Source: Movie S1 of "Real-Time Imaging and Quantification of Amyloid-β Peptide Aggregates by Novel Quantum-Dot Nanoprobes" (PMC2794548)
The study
The authors attach green-emitting quantum dots (Qdot 525, PEG-coated) to human amyloid-β 40 peptide, about six peptides per dot, as a probe for following amyloid-β by fluorescence microscopy in vitro and in cells.

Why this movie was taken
It is the time-lapse 3D (4D) imaging of the probe in vitro. There are no cells. Unlabelled amyloid-β 42 (100 µM) containing 0.1% probe was incubated in PBS at 37°C in a glass-bottom well. Green is quantum-dot fluorescence and reports where labelled peptide is. Single panel: a 3D reconstruction of swept-field confocal Z-stacks (60x objective, 488 nm excitation), with white lines outlining the imaged box. The paper gives the observed volume for this type of experiment as 138 × 138 × 100 µm. Stacks every 30 min; the caption states 24 h of incubation, the text about 20 h of observation. Playback 4 h/s. No clock or scale bar is visible in the frames supplied.

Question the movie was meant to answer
Does the distribution of labelled peptide in the well change during incubation and, if so, how, where and when?

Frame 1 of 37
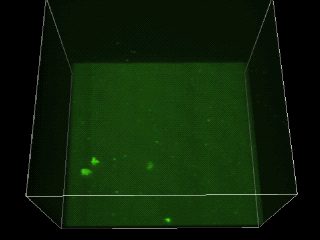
Amyloid-β 42 is a short, sticky peptide, and at 100 µM in warm PBS it is far above the concentration at which it stays soluble. In other in vitro work, its monomers first form nuclei; fibrils then elongate by adding monomer at their ends, and fibril surfaces seed further nuclei (PMC4498454). Fibrils can also tangle into larger aggregates. With no cells here to make, clear or degrade peptide, any redistribution must come from self-assembly, diffusion, flow, settling or sticking to the glass. The quantum-dot probe is a sparse tracer: each dot carries about six amyloid-β 40 peptides, which should let it join growing amyloid-β 42 assemblies, so unlabelled peptide is seen only indirectly. The movie asks whether, where and when the labelled peptide leaves the dispersed state.

At the start, most labelled peptide is probably still monomeric or in assemblies too small to resolve, as in a similar assay where the probe begins dispersed in solution (PMC3753230). The movie itself shows an even haze confined to one broad face of the box, probably the well bottom, beneath nearly dark solution. Some of this haze may be probe adsorbed to the glass or background from the glass, so it is not a direct measure of dissolved peptide. A few compact clumps and scattered specks already stand out. They may be early aggregates, seeds carried over from preparation, or clustered dots; one frame cannot separate these. No network is visible yet.

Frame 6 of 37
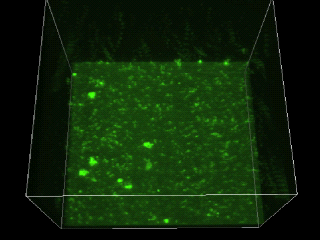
Labelled peptide is now gathering into visible aggregates throughout the well: over roughly 2.5 h (if each frame is one stack), resolved specks on the broad face, probably the glass, rise from a handful to about a hundred and cover about 9% of it instead of 1%. This is expected if nuclei form at many sites and elongate, recruiting the probe, although settling and sticking of assemblies formed in solution could contribute too. Faint dotted trails now appear in the volume above, probably mobile aggregates caught at successive depths as they drift during a stack. A second view of the same well shows them running mostly sideways in a shared direction, which suggests slow flow as well as diffusion.

The large clumps behave differently. Several new ones appear between one stack and the next at nearly full size, then stay put, so they more likely settled and stuck than grew in place. They and the original clumps hold nearly constant size but brighten by about 15–40% above the surrounding haze, probably by binding more probe, although quantum dots can also brighten under illumination. The haze itself does not fall, so no depletion of unresolved probe shows yet, and no continuous network has formed.

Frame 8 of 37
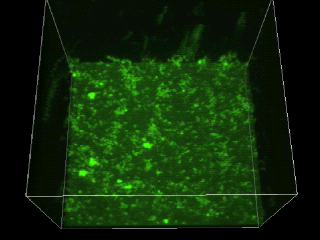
Amyloid assembly is moving from many separate small aggregates to clusters of aggregates. Over about an hour, isolated specks on the presumed glass face are joined by irregular, lacy patches and short chains, and some now stand up from the surface into the solution.

Monomer addition probably continues, but the patches look too large and sudden to come from it alone. One patch appears within a single stack interval and then keeps its shape, and another appears beside a compact clump in the latest interval, as if ready-made flocs had landed and stuck. Others enlarge over both intervals, perhaps by catching more material. The trails in the volume above fit this: they are now fewer, but some are broader and brighter, suggesting that small drifting aggregates have merged into larger ones, although they may be different aggregates in each stack.

The compact clumps barely change in size, so they are not obvious centres of outward growth. Haze between the patches is as bright as at the start, so no depletion of unresolved probe is detectable, although part of this signal may come from the glass. The patches do not yet form a continuous layer.

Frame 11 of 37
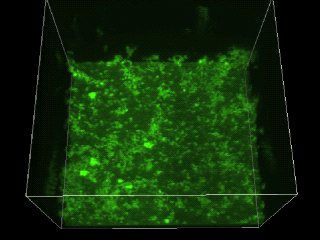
Aggregates are now piling onto one another, so the deposit on the presumed glass face is thickening and its separate patches are joining. Over about 1.5 h the lacy material spreads between neighbouring patches, most clearly in two opposite corner regions, while much of the middle stays sparse.

Growth is stepwise and local. A chain in one far corner becomes distinct within the first interval, lengthens in the second and then hardly changes, whereas the opposite far corner fills and rises over the last two. Older patches and compact clumps keep their places and shapes, so attached aggregates neither slide nor visibly dissolve. This favours landing of ready-made flocs over even growth from monomer, though elongation too fine to resolve probably continues. One small branched piece holds its position just above the surface over the three latest stacks, so it is probably tethered by strands too thin or sparsely labelled to see.

Drifting trails are fewer and mostly fainter, consistent with capture of mobile aggregates, but some remain to supply the deposit. Haze between the strands shows no clear fall.

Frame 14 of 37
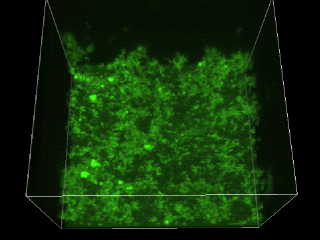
Floc capture is now building the deposit into a porous, three-dimensional network. In the first half hour, a large lacy mass appears along the far edge, forming a mound with a new compact clump nearby, and then largely keeps its shape. The small piece held above the surface can no longer be told apart from it.

Two later arrivals give the best evidence yet for landing. Blurred, streaked aggregates hang above the far edge in one stack; in the next, a sharper mass stands at the far-left corner and a new mound lies below where the other streak was. These are probably the same flocs slowing and sticking, though half-hour gaps prevent proof.

Meanwhile, strands fill the far part of the middle and the near-right floor, but the near part of the middle stays open. Pores persist within the new material, so sticky contacts probably lock flocs together before they can pack tightly. Haze in the pores changes by only about 5% or less, so the growing network has not yet clearly used up the unresolved probe, or much of that haze comes from the glass.

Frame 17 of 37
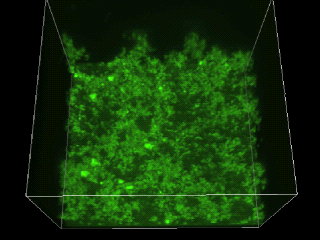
Flocs are now landing on flocs, so the network grows upward into the solution as well as filling its gaps. A faint plume appears on the far-edge mound after about an hour and is broader half an hour later, when a second plume stands beside a neighbouring mound. Their soft outlines suggest loose packing or slight movement during the stack. Mounds that project into the solution probably meet drifting flocs first, which would favour growth at their tips.

The open ground in the near part of the middle closes abruptly: a wide lacy patch appears there within the first half hour, too large and sudden for monomer addition alone, and then becomes denser without moving. The central pore and the compact clumps persist, so the attached framework is largely fixed. One exception is the far-left mass, which becomes narrower and its side lobe seems to drop, so newly landed, weakly held flocs may still settle.

Few separate drifting trails remain, so the pool of mobile aggregates is probably shrinking.

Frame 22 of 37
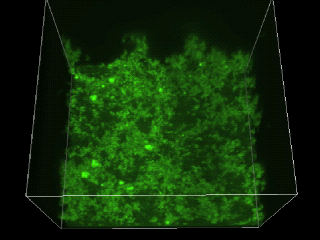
Assembly at the visible scale has nearly stopped: over about 2.5 h the network adds no clear new mounds, and its plumes grow no taller. Drifting aggregates have almost vanished from the solution above, so the likeliest reason is that the supply of mobile flocs has nearly run out. Elongation or exchange of peptide at fibril ends could continue unseen.

The attached framework holds: the central pore, compact clumps, most mounds and the middle plume keep their arrangement, which implies many lasting contacts between aggregates. The plume's overhanging arm, already present, stands out more clearly as an arch but does not lose material. Only loosely held material alters: the far-left mass thins, and its side lobe shrinks to a small, apparently separate remnant within about an hour, probably through slow settling or detachment.

The right half dims while keeping its outline, and the left side does not dim to match. The loss follows straight-edged bands running the whole length of the floor, which points to uneven illumination rather than dissolution of the strands.

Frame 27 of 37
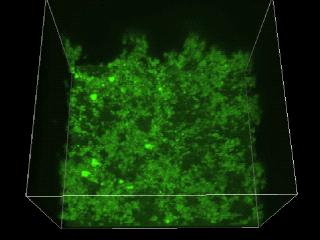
The amyloid network is now largely arrested, with only small late additions. Over about 2.5 h its central pore, compact clumps and mounds keep their places, and the far-edge plumes grow no taller, as expected if many contacts hold the aggregates together.

Two local changes stand out. About an hour in, a gap on the near-right side seems to narrow as lacy strands appear across part of it and remain, by landing of a floc or a shift of loosely held neighbours; the edge of a bright illumination band crosses the same spot, so this one is less certain. Half an hour later, a soft cap appears on a mound at the right side of the well and stays; it is hard to see from above but clear in a second, angled view of the same well, and is probably a late floc landing on older material. Between these views another faint mass hangs near the far-left mass in one stack and is gone in the next, probably a floc drifting past without sticking. So mobile aggregates are rare but not exhausted.

The right half brightens again, but only partly, and parts of the left brighten too, again in long straight bands with the outline unchanged. That favours shifting illumination over dissolution or regrowth. Fibril elongation or monomer exchange below resolution cannot be judged here.

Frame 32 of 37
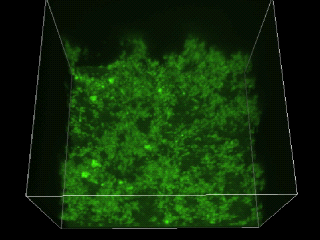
The amyloid network stays arrested over another 2.5 h or so. Its mounds, central pore and other gaps keep their arrangement, no new patch clearly lands, and no large drifting floc stands out in the solution above. This suggests that the few remaining mobile aggregates add little, and that many contacts between aggregates hold the framework without visible compaction. Exchange or elongation at fibril ends could continue below resolution.

Even the loosest material shows no secure change. The middle plume's arch becomes fainter along its outer arm and the far-left mass looks more diffuse, but the solid part of that plume and the left side of the network dim as well, mainly in the second half of the interval, so slow loosening cannot be told from weaker light.

The compact clumps there dim while keeping nearly the same size and place among unchanged neighbours. Dissolution should also open the surrounding lace, which it does not, so a change in illumination or focus is likelier.

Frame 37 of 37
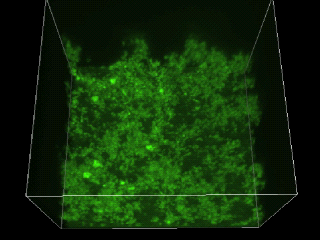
The amyloid network ends the recording as an arrested, porous deposit, with no clear new patches and no taller plumes over about 2.5 h. Its compact clumps, pores and surrounding lace keep their spacing, so the framework holds as one connected body without visibly collapsing or compacting.

Loosely held outer parts change little. The outer arm of the middle plume stays a row of faint beads whose brightness rises and falls with the plume itself, so it does not clearly break up. The small remnant beside the far-left mass sits at most a micrometre or two lower, perhaps through slow settling. A bright speck on the far-right mound stands out in some stacks and fades in others while holding its place, so it is more likely a fixed aggregate caught unevenly by light or focus than one that lands and leaves.

The left-side clumps brighten again and later dim, in step with long bands of the floor, which points to illumination rather than dissolution or bleaching. The far-left mass is also distinct again, so its earlier diffuseness was probably not loosening.

Overall, labelled peptide moved from an unresolved haze into a surface-associated network, mostly early. Exchange at fibril ends could continue unseen.

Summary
Amyloid-β 42 at 100 µM is strongly supersaturated, so it self-assembles without cells; sparse quantum-dot-labelled amyloid-β 40 reports where assemblies collect. Times assume one stack per frame (about 18 h in total).

At 0 h, labelled peptide showed as an unresolved haze at the presumed glass face with a few clumps. By about 2.5 h, resolved specks there had risen from a handful to about a hundred, consistent with widespread nucleation and elongation, plus settling. By 3.5 h they formed lacy patches, while drifting aggregates streaked through the solution above. From about 3.5 to 8 h, patches appeared stepwise, joined and rose into mounds and plumes roughly 40 µm high if the box is 100 µm tall, probably as flocs landed and stuck to one another. Drifting aggregates meanwhile became scarce. From about 8 to 10.5 h, visible growth nearly stopped, although the far-left mass thinned. Until 18 h the porous network largely held its form, apart from two small late changes: a possible partial filling of a gap at about 11.5 h and a floc that probably landed on a side mound at about 12 h, seen clearly in a second view of the well. Sticky contacts between aggregates probably lock the framework, but molecular exchange could continue unseen. Later brightness changes run in long straight bands and come from illumination, not gain or loss of peptide.

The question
Yes, the distribution changes. Labelled peptide goes from haze with a few clumps (frame 1) to scattered aggregates and patches (frames 6 and 8), then to a porous network rising from the presumed glass face (frames 11 to 17). Most visible redistribution happens in the first 8 h; frames 22 to 37 show little further change. A rise to a plateau and aggregates on the well bottom, about 50 µm thick at 100 µM, are also reported for this probe (PMC3753230).

The movie answers where and when clearly at this scale, but how only partly. Stepwise arrivals and drifting aggregates favour floc landing, but half-hour gaps hide individual landings, and nucleation and elongation are unresolved. Haze in the pores stays near its starting level through 8 h and falls only modestly later, while illumination varies, so depletion of dissolved probe cannot be measured. With no unlabelled-dot control here, fluorescence does not prove that every structure is amyloid-β 42 fibril.

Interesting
First, the compact clumps present at the start persist to the end with little enlargement, while lace forms widely elsewhere. Yet they brighten during the first hours, so they may bind probe without spreading outward; they could be clustered dots or non-fibrillar peptide. I am fairly sure of their persistence, unsure of their nature. Thioflavin staining and correlative electron microscopy could identify them; filtering the starting peptide would test whether they matter.

Second, the network keeps its pores for some 10 h without visible compaction, suggesting a gel-like solid held by lasting contacts. Lysozyme amyloid fibrils can likewise assemble into low-density gel clusters (PMC9953743), though under different conditions. I am moderately confident; tracking embedded beads or gentle flow would test its stiffness, and photobleaching labelled peptide would test exchange.

Third, growth stops with plumes occupying only the lower solution, as drifting aggregates become rare. Depletion of mobile flocs could set the final height, and early mounds could set where plumes form. The late cap on an existing side mound fits this. It is plausible but unproven: adding fresh peptide after arrest should restart growth, and faster imaging would show whether flocs land preferentially on tips.

